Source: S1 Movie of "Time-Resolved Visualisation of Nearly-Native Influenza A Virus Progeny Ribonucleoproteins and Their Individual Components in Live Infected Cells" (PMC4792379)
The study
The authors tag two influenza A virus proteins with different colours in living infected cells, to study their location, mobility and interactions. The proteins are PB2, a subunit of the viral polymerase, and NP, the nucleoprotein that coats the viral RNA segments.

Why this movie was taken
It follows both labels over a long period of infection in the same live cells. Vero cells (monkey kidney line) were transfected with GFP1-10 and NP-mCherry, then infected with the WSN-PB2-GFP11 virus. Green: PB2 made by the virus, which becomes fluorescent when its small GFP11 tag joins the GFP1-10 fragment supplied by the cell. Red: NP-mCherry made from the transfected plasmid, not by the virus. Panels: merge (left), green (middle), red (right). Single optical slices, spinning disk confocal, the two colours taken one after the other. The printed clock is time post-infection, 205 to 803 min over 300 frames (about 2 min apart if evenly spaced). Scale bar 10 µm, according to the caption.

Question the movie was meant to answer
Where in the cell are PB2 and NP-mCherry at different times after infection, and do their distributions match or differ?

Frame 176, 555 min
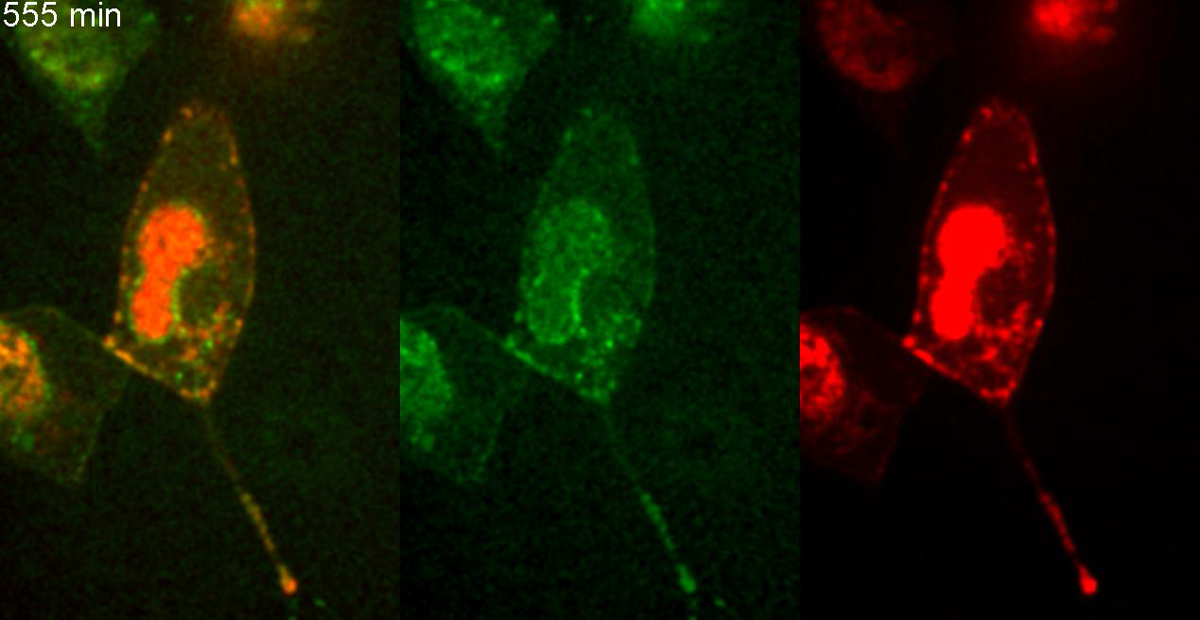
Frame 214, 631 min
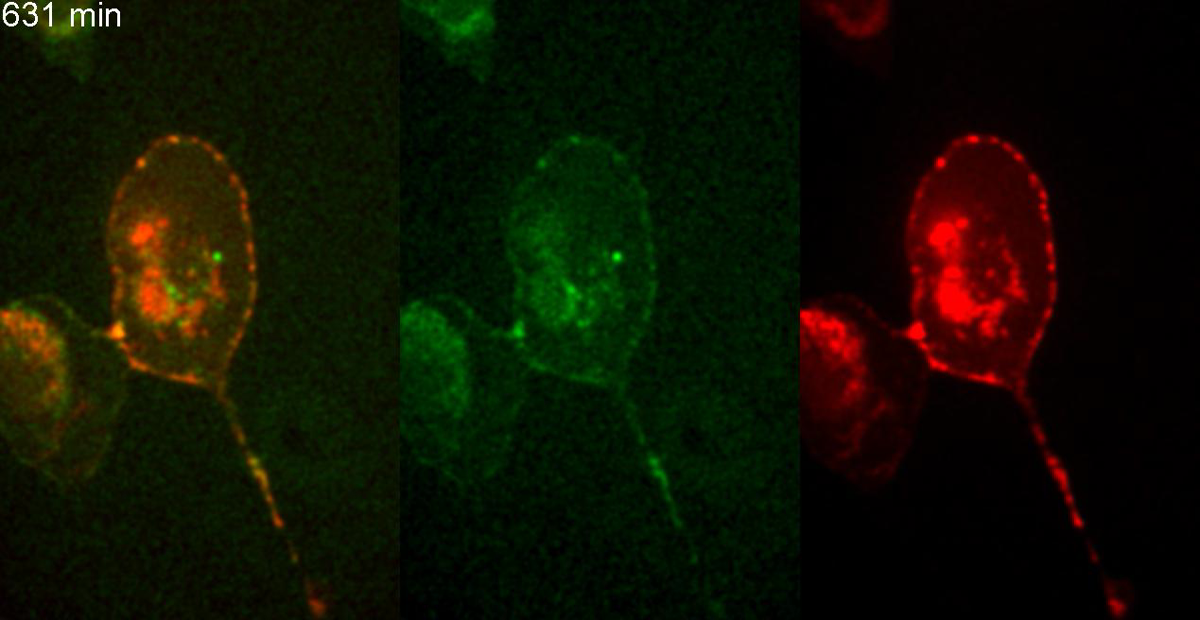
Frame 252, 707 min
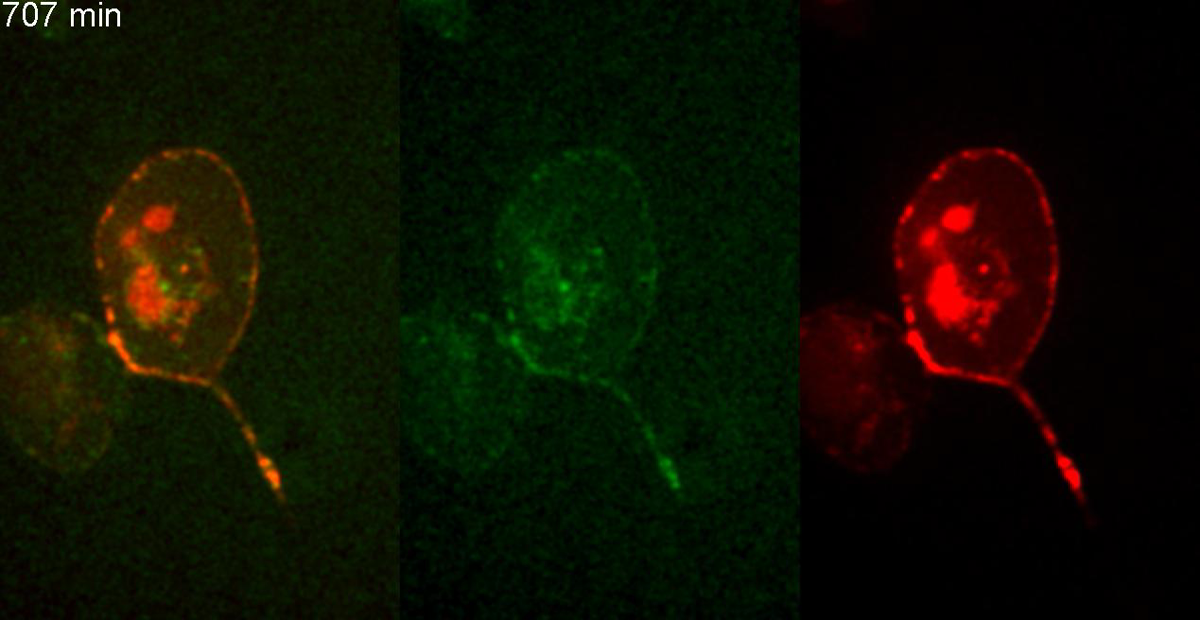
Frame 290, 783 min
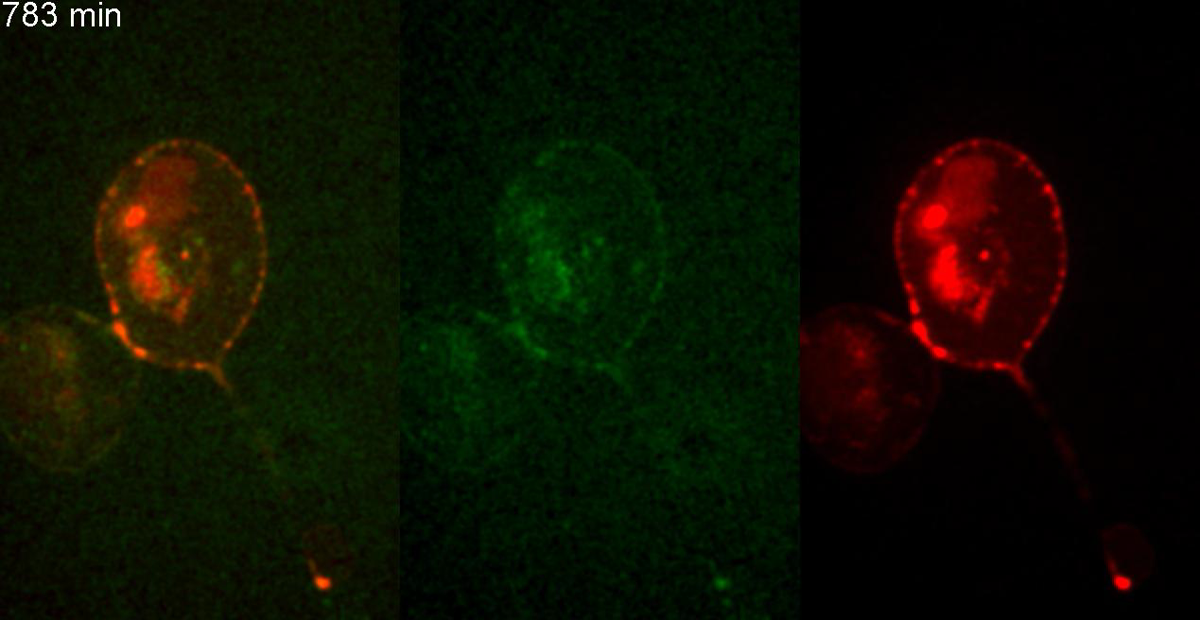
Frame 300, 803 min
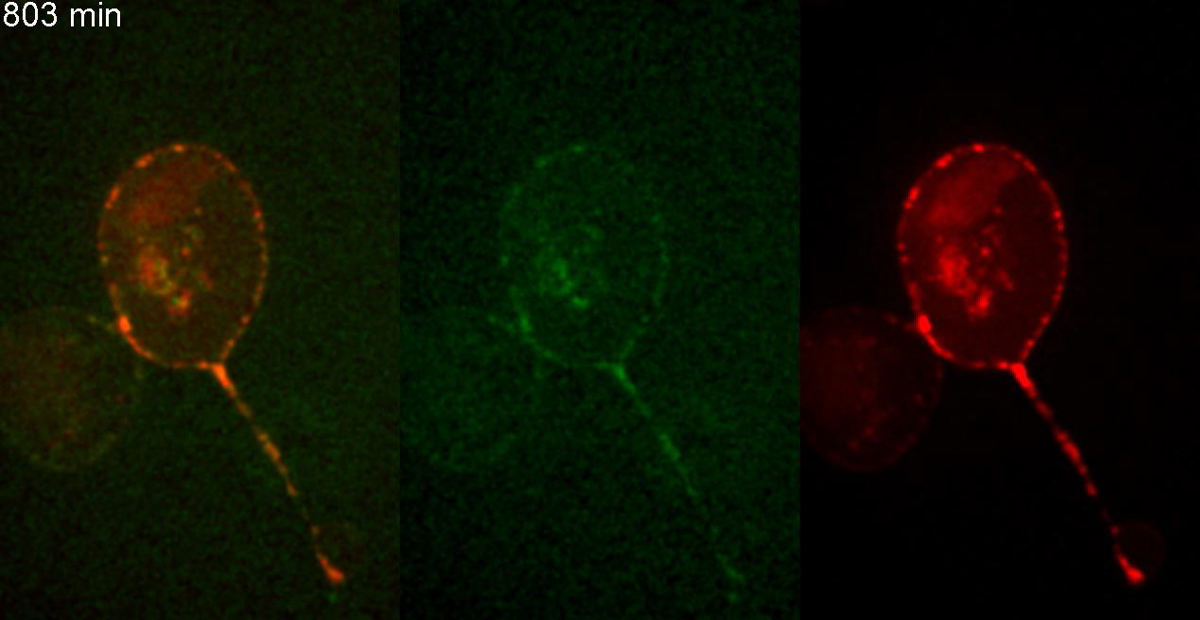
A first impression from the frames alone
A small NP body inflates into a smooth sphere almost without PB2. Frames: a small compact NP spot beside the upper clump at about 649-665 min enlarges through 707 min into a smooth, uniform sphere by 751-767 min, while neighbouring clumps shrink or dim. PB2 in it is no higher than in the cytoplasm, which shows that NP signal does not leak into the PB2 channel. Inference: it looks like a nuclear bleb or micronucleus filling with free plasmid-made NP while RNP-bound protein is left behind; a liquid NP droplet is the alternative. The size, uniformity and PB2 exclusion are not predicted by the background.

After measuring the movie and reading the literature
A ball of viral protein swells, then collapses
In one influenza-infected cell, a small ball of tagged viral nucleoprotein touching the nucleus swells steadily for two hours into a smooth sphere and then, within minutes, slumps into a larger, dimmer pocket, as a filling blister would if it gave way.

This is one event in one cell, with no membrane, lamin or DNA label, no z-stack and no uninfected time-lapse. What is seen is firm; its cause is untested.

In the central cell of S1 Movie, after much nucleoprotein has left the nucleus, a small round NP-mCherry body touches the upper nuclear clump from frame 214 (631 min). It then inflates: about 1.7 µm across at 657 min, 3.0 at 703 and 4.75 at 777 min, becoming circular and uniform. Brightness falls about 15% while volume, assuming a sphere, doubles late on, so protein seems to enter, not just dilute.

A single slice makes focus the obvious worry. Focus does jitter and has a small measurable effect on size (r = -0.43), but moves the radius by only about 0.04 µm against a change of 1.6 µm. The small stage is the brightest, not a blurred cap.

The first reader stopped before the most informative step. Between frames 287 and 288 the edge loses about a third of its steepness, never to recover, while the rim, a nearby dot and the cell area show no focus step. Within ten minutes the sphere is an irregular pocket about 1.7 times larger in section and about half as bright, with red in a fixed window kept. Red then fades, but a control dot dims too, so part of that fade may be focus.

A shell that fails explains this best: a nuclear bleb or swelling fragment, about 60%. A simple droplet should stay round. Yet the contents did not flood the cytosol and the pocket kept its edge for at least 24 minutes, which goes against plain rupture of a sac of free protein and leaves a gel-like state, or an outer membrane that held, open.

The PB2 claims are not confirmed. Raw green in the sphere is above cytosol, but the excess is a constant 6% of red before and after collapse, as leakage or a fixed PB2 share would both give. The sphere is poor in green relative to NP (0.10 v 0.24 in the nucleus). That it holds free NP with RNP left behind is compatible with the paper's free-like NP, no more.

The paper does not describe the body; Fig 4 shows only its early stage, unmarked, and its uninfected NP-mCherry cells, few and fixed, show no spheres. Blebs that form and then rupture are known, as are herniations caused by other viral proteins. WSN left lamin A/C normal in A549 cells, which does not favour a WSN-specific cause. I found no influenza example. It is a new case of a known kind; infection, overexpression, light damage and cell death cannot be separated.

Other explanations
1. Liquid or gel-like NP condensate, about 20%. For: round, smooth, uniform, and the contents stay together after collapse. Against: dims as it grows, and turns within 2 min into a larger, half-as-bright irregular pocket. A condensate dissolving inside a still-closed nuclear lobe is not excluded.

2. NP in a vacuole, lysosome or autophagosome, about 12%. Against: first seen touching the nucleus. No marker, so not excluded.

3. Focus, drift or clipping, about 5% for the inflation. Against: edges are similarly sharp throughout, the small stage is clipped-bright, and radius barely follows focus jitter. For the collapse: focus controls do not step at frame 288. For the later fade, focus may contribute.

4. Gas-bubble nuclear death (PMC4480731), about 3%: also takes in nuclear fluorescent protein, but followed UV/cold and was retarded at 37 °C.

As causes of a bleb, not excluded and not separable here: cell death, NP overexpression, phototoxicity over about 10 h, or infection itself.

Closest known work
Nearest opened: PMC13761373: NLS-GFP time-lapse, over 80% of resolvable nuclear blebs form before rupture, over 70% of ruptures within 25 min, repeatedly. Same: bleb first, then failure. Left as new: an influenza-infected cell, a sphere filled with NP inflating smoothly for two hours, and contents staying in a pocket after collapse.

PMC3206950 (opened): interphase nuclear budding; cites HIV-1 Vpr blisters (de Noronha 2001) and reovirus sigma-1s herniations (Hoyt 2004), nearest viral kin, originals not opened.

PMC8657697 (opened): adenovirus, membrane protrusions, lamin A/C loss, late rupture; no single inflating body in the passages read.

PMC7072679 (opened): H9N2 moves lamin A/C to the cytoplasm in A549; H1N1/WSN, the strain background here, did not. This goes against a WSN-specific lamina defect.

PMC13419497 (opened): nuclear size follows overexpressed-protein osmotic pressure in fission yeast; possible driving force only.

PMC4480731 (opened): nuclear bubbles after UV/cold.

PMC13506004 (opened): early nuclear DNA blebs with herpesviruses and HPIV3, not with VSV.

Searches found no influenza example; open-access titles and abstracts only.

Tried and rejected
First tracker failed; replaced by seeded half-maximum fits. Linear radius and constant influx fit about equally (residual 0.76 v 0.84 µm3): no growth law claimed. Collapse masks in checks took in other nuclear material; a check still includes halo; the fixed-window test needs no mask and agrees. Cross-talk control from early nuclei was uninformative. My earlier reading that the green disc shows about 2x PB2 is withdrawn: it is raw green, a constant 6% of red. Nuclear mass balance not possible (clipping).

